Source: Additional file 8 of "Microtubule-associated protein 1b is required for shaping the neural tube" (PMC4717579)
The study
The authors disturb microtubules with drugs, or reduce Map1b function with morpholinos or a truncated protein, in zebrafish embryos. They examine cell shape and behaviour while the neural tissue is being shaped, a period they call neural convergence.

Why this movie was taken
It is the control (wild-type, AB strain, uninjected with morpholino) for a companion movie of a map1b morpholino embryo. Scattered cells express membrane-targeted GFP (mGFP, shown in grey), which outlines them; unlabelled cells are dark. Single panel, live confocal imaging, dorsal view, anterior towards the top. The caption gives about the 2-3 somite to 6-7 somite stage, although the text describes related imaging as neural plate stage. The printed clock runs from 0 to 61 min; the caption says 1 min intervals, which does not match the file's 160 frames, so trust the clock. A small star marks an individual cell. The midline is not marked and no scale bar is visible.

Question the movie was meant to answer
How do the shape, position and membrane protrusions of labelled neural cells behave over time in a control embryo?

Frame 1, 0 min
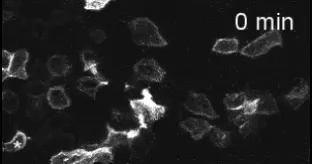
The neural plate of this wild-type embryo is a sheet of progenitors that must narrow and thicken into a neural keel. From other work in zebrafish, plate cells move toward the midline, extend medially directed protrusions and gradually elongate as the plate folds inward. Actin probably drives the protrusions, while microtubules, stabilised by proteins such as Map1b, are thought to support elongation and keep a cell's activity polarised. As the control for Map1b depletion, this movie asks what the cells do when that machinery is intact.

Mosaic mGFP marks the plasma membrane of scattered cells, so the dark spaces between them are presumably filled with unlabelled neighbours rather than empty. At the start, the cells do not share one shape. Some are nearly round, others are polygonal or taper to a point, and only a few are clearly elongated. The most strongly labelled cell bears blunt, lobed extensions, and the starred cell has a short, thin projection, so membrane activity is already under way in some cells. The rounder outlines could be cells yet to elongate, cells rounded for division, or tall cells cut across by the optical plane. With the midline unmarked, one frame cannot show whether protrusions point medially.

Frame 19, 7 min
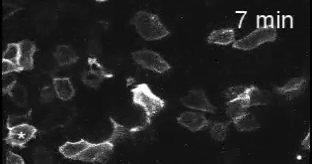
The labelled progenitors are converging. Cells on the two sides of the field shift toward each other, while those between them make little sideways progress, which suggests that the unmarked midline runs through the central region. A shared anterior shift is probably tissue movement or drift. Such opposed movement fits the plate narrowing, although it cannot separate active crawling from being carried by neighbours.

Cells also reshape individually. One central cell changes gradually from a rounded outline to an oblique spindle, as if elongating, while several others barely change. The brightest cell draws its anterior lobe into a broader edge as its posterior foot thins to a beaded strand leading to a bright bulb beside a fainter neighbour, probably through local actin remodelling and retraction. On the starred side, a small cell keeps a short bright protrusion pointing toward the presumed midline throughout, as expected for polarised activity. The starred cell now shows a broad polygonal profile with small spikes, partly because it has moved fully into view; true spreading is possible but cannot be judged from this.

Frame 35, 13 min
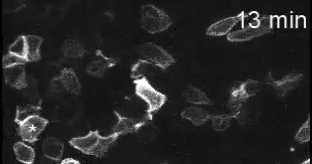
Convergence continues, and it is graded across the plate: the starred cell and others on its side shift farthest toward the presumed midline, the brightest cell moves the same way only about a quarter as far, and lateral cells of the opposite flank edge the other way. The cells that stand almost still now lie between the brightest cell and the opposite flank, so the midline is probably there, unless shared sideways drift has displaced this still zone. A shared anterior shift is superimposed.

Two progenitors on the opposite flank change from nearly end-to-end contact to lying partly side by side, while the more medial one becomes a longer spindle. They may be sliding past each other in intercalation, though a slightly different optical section could exaggerate this.

The middle of the brightest cell's posterior strand fades, leaving a dim gap before the bulb, which stays against the fainter neighbour. The bulb remains as bright as its owner and clearly brighter than the neighbour's own membrane, so it is probably still the tip of the brightest cell's process, thinned or partly out of plane. Anterior to the brightest cell, a small membrane spot grows steadily into a hooked arc, either an extending protrusion or the edge of another cell entering the optical plane.

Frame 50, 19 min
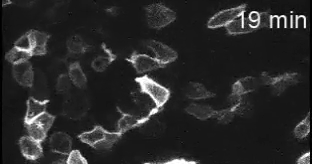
The progenitors combine continued convergence with local protrusive activity. The starred cell and its neighbours still lead, moving toward the presumed midline faster than the central cells, while most opposite-flank cells show little inward progress; only the most lateral one edges clearly inward. A shared sideways drift could mask some movement on that flank.

The hooked membrane anterior to the brightest cell now outlines a whole cell, so the arc was mainly its edge rather than a lone protrusion. From about 16 min this cell carries small branched projections on the side facing the starred flank. Without a marked midline, their medial bias cannot be judged.

The brightest cell re-establishes its posterior process: the dim gap fills from about 14 min, and foot and bulb form one continuous bright strand by about 17 min. Because the strand is as bright as this cell and much brighter than the neighbour it touches, it is probably the same process regrowing or returning to the optical plane. Actin-driven extension is likely, but adhesion or pulling is not shown. The neighbour's body narrows meanwhile, and the starred cell also loses some breadth, consistent with elongation or a changing optical section.

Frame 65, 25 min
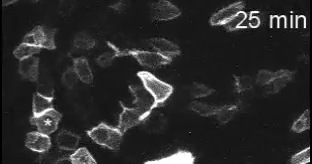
The progenitors keep converging while their protrusions probe and meet neighbours. The starred flank still moves inward faster than the central cells, whereas lateral opposite-flank cells creep the other way only slightly. Between the brightest cell and that flank, two nearly stationary cells shrink, one losing roughly a third of its visible profile. In the hindbrain plate, cells near the midline shrink their surface as they sink inward (PMC12509490); these may be doing so, or leaving the plane.

The cell anterior to the brightest one keeps its branched tip toward the starred flank. That tip and a small neighbour's process stay separated until about 22 min, then form a continuous bridge by 24 min that persists at 25. This probably reflects actin-driven extension and contact, but traction or adhesion is not shown.

The brightest cell's posterior process becomes a smooth stalk ending in a bulb of similar brightness. Beside it, a ragged, changing membrane edge becomes prominent from about 20 min, either a protruding margin or a dim cell entering the optical plane.

The starred cell does not continue narrowing; it stays broadly polygonal. Medial to its row, the bright border between two overlapping cells fades by 25 min, leaving one polygonal outline.

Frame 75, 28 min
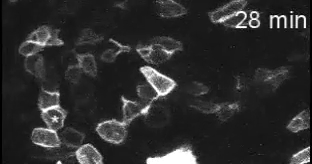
The progenitors keep converging while several contacts remodel. The starred cell and its neighbours still move inward fastest, and opposite-flank cells edge slightly toward them, so narrowing is weakly two-sided within the field.

The bridge anterior to the brightest cell is transient: it thins and has parted by 28 min. The forked process stays with the small neighbour, while the cell on the other side keeps a blunt tip, in which a small ring-like compartment has appeared by about 27 min. A loss of adhesion, retraction or movement out of the optical plane could explain the break; the ring could be a separate small cell or a folded part of this one.

The brightest cell's posterior stalk thins to a beaded thread while its bulb persists beside the neighbour, as if tethered there while the process is stretched or withdrawn. The adjacent ragged margin fades, then becomes a smooth, rounded profile, suggesting protrusion withdrawal or a changing section through a dim cell.

Farther posterior, the polygonal cell left after its internal border faded loses its corners by about 26–27 min and becomes a smooth oval. Reduced adhesion or cortical tension could round it; mitotic entry is possible, but no division is visible.

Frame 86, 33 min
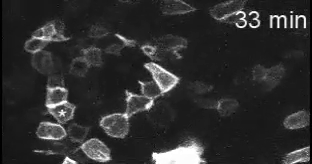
The neural plate keeps narrowing from both sides: the starred cell and its neighbours move inward about twice as far as the central cells, and several opposite-flank cells shift toward them. Nearly stationary cells between the brightest cell and that flank keep fading, consistent with sinking near the midline or loss from the plane.

The brightest cell stays linked to its bulb rather than detaching, and the thin stalk keeps nearly the same length, so no clear reeling-in occurs. Beside it, the smooth dim profile becomes a small angular cell with a short spike toward the starred flank, which appears by 29 min, withdraws around 30–31 and returns by 33. Such cycling suggests actin-driven probing. The adjacent neighbour keeps its similarly directed spike while its profile broadens.

The oval cell posterior to them regains a corner at this contact but otherwise stays large and rounded, so mitotic rounding remains possible; no division is visible. Anteriorly, the body of the cell touched by the earlier bridge fades between about 30 and 33 min, leaving its small ring and a faint arc. Most neighbouring cells keep their brightness, so this is probably a local tilt or sinking rather than a field-wide focal jump.

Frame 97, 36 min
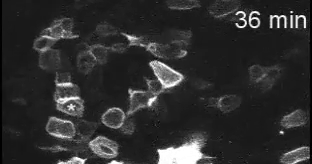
The plate keeps narrowing, still led by the starred flank: the starred cell moves inward about twice as far as the brightest cell, while some opposite-flank cells edge toward it. The starred cell's posterior point becomes blunter, and its anterior neighbour's medial side bulges inward; both keep their bright shared border, so they advance together rather than separating.

The posterior oval cell changes fastest. After about 8 min as a large, rounded profile, it develops an indentation on its anterior, medial side around 34–35 min, and within a minute its outline is split into a smooth ring and a dimmer lobe. Together they cover about the same area as the oval did. Rounding, indentation and splitting in this order suggest cytokinesis, with one daughter partly out of plane. However, two overlapping cells shared this place before the oval formed, so their renewed separation is also possible, and without a nuclear or spindle marker neither can be proved.

Contacts keep cycling. The forked process rejoins the ringed cell anteriorly by about 34 min, probably by renewed extension, and that cell's broken outline largely closes. A posterior cell's thin process toward the starred flank disappears around 34 min, through retraction or loss of focus.

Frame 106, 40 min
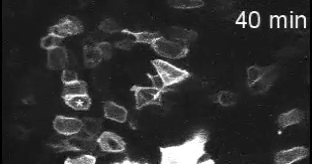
The plate keeps narrowing from both sides. The starred cell still leads, moving inward at least twice as far as the central cells, while several opposite-flank cells shift slightly toward it. Its bright borders with its anterior neighbours persist, so the row advances as a unit.

The posterior ring-shaped cell shows the clearest reshaping: it stays smooth and round until about 38 min, then gains corners and becomes an oblique four-sided cell by 40 min. The change is progressive, and nearby cells keep their outlines, which favours real respreading against neighbours over a field-wide focal jump. Mitotic exit could explain it, but the adjacent dim lobe only shrinks and fades, so a sister cell remains unproven.

Central cells pack closer together. The brightest cell broadens into a triangle and approaches its posterior bulb, which narrows to a thin strand across the neighbour, keeping the contact. The small angular cell between them is reduced to a narrow triangle with a spike, either squeezed, sinking, or leaving the plane. The neighbour's posterior tail, which reached toward the ring, disappears by 37 min, probably by retraction or loss from the plane. Anteriorly, the forked process stays joined to the ringed cell.

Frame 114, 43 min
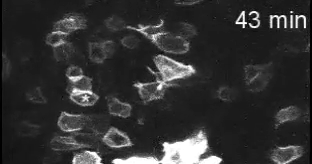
The progenitors keep converging while individual cells re-form corners and processes, many biased across the plate. The starred cell again moves inward faster than the central cells, and some opposite-flank cells edge toward it. It also flattens into a side-to-side lens while keeping its bright anterior border, and the small cell at the front of its row rounds into a ring.

The larger ring-like cell farther posterior loses its rounded outline around 41–42 min and grows a point toward the presumed midline, ending in a short spike by 43, and becomes diamond-shaped. This is the clearest new medially directed shape change, probably actin-driven, though its cause is not shown. The recently four-sided cell anterior to it becomes indented rather than rounding again.

Between the brightest cell and its neighbour, the small angular cell dwindles to a sliver carrying a long thin spike toward the starred flank, as if squeezed out or sinking while the larger cells close together. The neighbour withdraws its posterior corner by about 42 min, leaving a ragged, blunt margin, yet keeps its own spike toward the starred flank. Anteriorly, the forked process slims and gains a curved branch around 43 min, pointing toward the opposite flank, so not all probing shares one direction.

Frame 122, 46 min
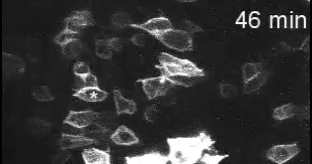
The plate keeps narrowing from both sides: the starred cell advances fastest, the brightest cell and its neighbour move the same way a little over half as far, and opposite-flank cells edge toward them. The brightest cell also stretches its pointed end toward the opposite flank, so it appears to move farther than its body does. The starred cell tapers into a spindle with points at both ends, continuing its lengthening across the plate, and the formerly four-sided cell medial to it grows an anterior point.

The spike left by the small squeezed cell beside the brightest cell shortens from about 44 min to a stubby fork, probably by retraction, so that cell has almost gone from this plane. A small rounded cell farther across, in the nearly still zone near the presumed midline, also shrinks. Both could be sinking inward. In contrast, the dim lobe beside the former oval cell, reduced to a spot until about 44 min, grows back into a crescent by 46.

Meanwhile a faint fan beyond the bulb sharpens into a wedge with two borders, either a sheet-like protrusion or another cell entering the optical plane. Anteriorly, the space between the curved branch and the ringed cell fills into a complete outline, so that branch, and perhaps much of the forked process, was probably the edge of a second cell rather than free protrusions.

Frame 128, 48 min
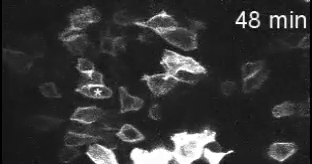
The starred flank is still carried inward while the opposite flank barely shifts sideways, so the plate keeps narrowing. The lead has passed from the starred cell, which now moves little faster than the brightest cell, to progenitors just medial and posterior to it. The starred cell keeps its lateral point but loses its medial one to a rounded end, so its taper was not a stable polarised tip.

The neighbour behind the brightest cell retracts its spike toward the starred flank to a blunt knob by about 47 min, then regrows short branches by 48, consistent with cycling actin-driven probing. Behind the brightest cell, the wedge opens into a rounded, closed profile as their shared border bows forward. That favours a separate cell over a sheet-like protrusion, with one cell pressing into the other or the optical section shifting. The dim lobe posterior to the neighbour also closes into a small ragged outline, so it is a cell profile rather than debris. Posteriorly, a fine process becomes clearer between flank cells and the diamond-shaped cell, probably a medial protrusion, though its owner is uncertain.

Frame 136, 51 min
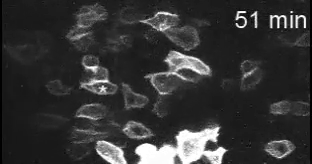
The plate keeps narrowing, now clearly from both sides: opposite-flank progenitors shift toward the centre while the starred cell and the central cells advance the other way at similar speeds. The diamond-shaped cell farther posterior moves that way slightly faster. This front-to-back difference could reflect uneven convergence or a slight rotation of the embryo. The small rounded cell near the presumed midline keeps shrinking almost without moving sideways, as expected of a cell sinking inward, though loss from the plane would look the same.

The brightest cell's neighbour consolidates its probing toward the starred flank, as its stubby branches become a single rod by 50 min that then slims but persists. Its ragged posterior margin meanwhile straightens into a bright, sharp-cornered edge where the dim cell behind now meets it, suggesting a new contact or a cleaner optical section. The triangular cell beside the starred cell tilts its anterior process toward the starred cell, away from the presumed midline, so projections are not uniformly medial.

Farther posterior, a strongly labelled cell's long taper toward the opposite flank shortens into a lobed end, mostly between 50 and 51 min, probably by actin-based retraction. The small cell at the front of the starred row becomes round again, so its point was transient.

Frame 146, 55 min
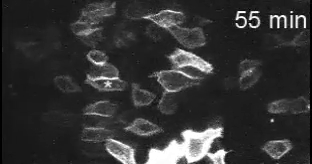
The plate keeps narrowing, with opposite-flank cells edging inward against the starred flank. The brightest cell's neighbour advances about as fast as the starred cell while the brightest cell lags slightly, so these central cells do not move as one rigid block. By 55 min the small rounded cell near the presumed midline has faded almost completely, after shrinking steadily in place.

The diamond-shaped cell stretches progressively into a spindle across the plate, lengthening by about a quarter with a point at each end. This is the clearest elongation of the interval; microtubules could support it, but they are not labelled and nothing here reports their role. The triangular cell shortens its process toward the starred cell to a stub as its medial corner sharpens by 54 min, so its lateral projection did not set a lasting direction. The spike of the brightest cell's neighbour becomes beaded but persists.

Behind that neighbour, the ragged dim profile rounds up smoothly by about 53 min and stays attached. It can be followed back to the lobe that split from the oval cell, so it may be that cell's sister, or an overlapping cell returning to the plane.

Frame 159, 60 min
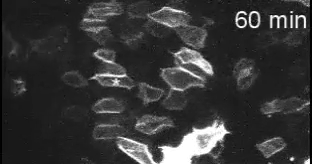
The plate keeps narrowing from both sides near the end of the movie: the starred row moves inward, opposite-flank cells move toward it, and the brightest cell's body shifts about half as far as the starred cell while its edge facing the opposite flank holds its place. The still zone therefore lies just beyond that edge, where the midline probably runs, though shared drift could offset it. On the opposite flank, a long profile now stretches across the plate, so flattening in that direction is not confined to the starred side, although more than one cell may contribute to it.

Individual polarity remains changeable. The brightest cell's neighbour withdraws its spike toward the starred flank by about 57 min, leaving a mostly smooth margin, so that protrusion was persistent but not permanent. The dim cell behind it spreads from round to flat-edged by 60 min, through regained contact or a changing optical section.

The former diamond-shaped cell loses its clean spindle shape without shortening: its ends blunt and a bright line crosses its interior, either a membrane fold or an overlapping cell. The starred cell is again tapered at both ends, while the strongly labelled posterior cell develops a fringe of fine protrusions toward the opposite flank, probably actin-driven.

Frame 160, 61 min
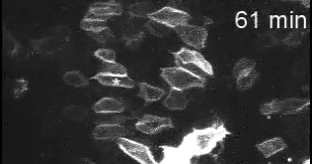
The neural plate changes little in this last minute. The starred row and cells lateral to it edge inward while central and opposite-flank cells stay almost still. That is too short an interval to show two-sided narrowing by itself, but it fits the slow, continuous convergence seen earlier. The starred cell keeps both tapered ends and its bright anterior border, and the strongly labelled posterior cell's fringe of fine protrusions persists. The line across the former diamond-shaped cell also remains, so it is not single-frame noise, though a fold and an overlapping cell remain equally possible.

On the opposite flank, the bright patch between two dim, rounded profiles looks more like an oblique band. It may be a shared or overlapping membrane, or a small focal shift; no division is visible.

Over the hour, this control shows sustained tissue narrowing while individual shapes and protrusions stay changeable and only partly medially biased, and cells near the presumed midline shrink out of the plane. Cell-shape maintenance by microtubules or Map1b cannot be tested without the morphant comparison.

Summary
The neural plate narrows as progenitors from its two flanks converge while remodelling their shapes and contacts; mGFP outlines only some of them. From 0 to 61 min, the gap between the starred cell and the brightest central cell shrinks by about 40%, and the gap between the starred cell and a lateral cell on the opposite flank by about half. Opposite-flank cells cross less of the field, moving most clearly in the first 7 min and the last 5. The brightest cell drifts toward them, however, so narrowing is strong on both sides of it. After 7 min the nearly still zone lies between the brightest cell and the opposite flank, where the midline probably runs unless shared drift displaces it. The anterior shift is probably tissue movement or drift.

Several cells in that still zone shrink almost in place and vanish from the plane between about 20 and 55 min. In the hindbrain plate, cells near the midline shrink their surface and internalise one by one (PMC12509490); that is the likeliest reading here.

The starred flank also reorganises: its cells are compact polygons or ovals at 25 min, the starred cell is a lens by 40, and many are flattened profiles lying across the plate by 61. Central cells extend and withdraw processes and pack together. Actin probably drives the protrusions and microtubules may support elongation, but neither is labelled.

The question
The movie answers partly. Position is clearest: cells move inward throughout, at speeds graded smoothly across the plate. For shape, the starred cell goes from roughly isodiametric at 25 min to about three times longer than broad at 61 min, with its long axis across the plate; other cells fluctuate. Protrusions are dynamic. Several central ones point toward the starred flank (25–55 min), away from the probable midline, others point elsewhere, and most are transient. Medial bias remains uncertain because the midline is unmarked and one plane can miss processes. The movie cannot test Map1b's role without the morphant comparison.

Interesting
1. Cells in the still zone shrink while lateral cells stay visible. One loses about three quarters of its profile between 33 and 53 min. They may be internalising at the midline, or tilting out of plane. The shrinkage is secure, its cause moderately so. Depth stacks would show whether they sink, and a myosin reporter whether their surfaces constrict.

2. Starred-flank cells flatten together while keeping bright shared borders (25–61 min). They may be compressed by converging tissue or elongating actively as an adherent row. The trend is fairly secure, its cause is not. Three-dimensional imaging would exclude changing tilt, and laser cuts beside the row could test compression.

3. A posterior cell rounds at 26–28 min, becomes indented at 34–35 min, and splits into a smooth ring and a dim lobe that together cover its former area. The ring is four-sided by 40 min, and the lobe dwindles, then regrows beside it. This order suggests a division, but two overlapping cells occupied the place before, so confidence is moderate at best. A histone reporter with full-depth stacks would decide.

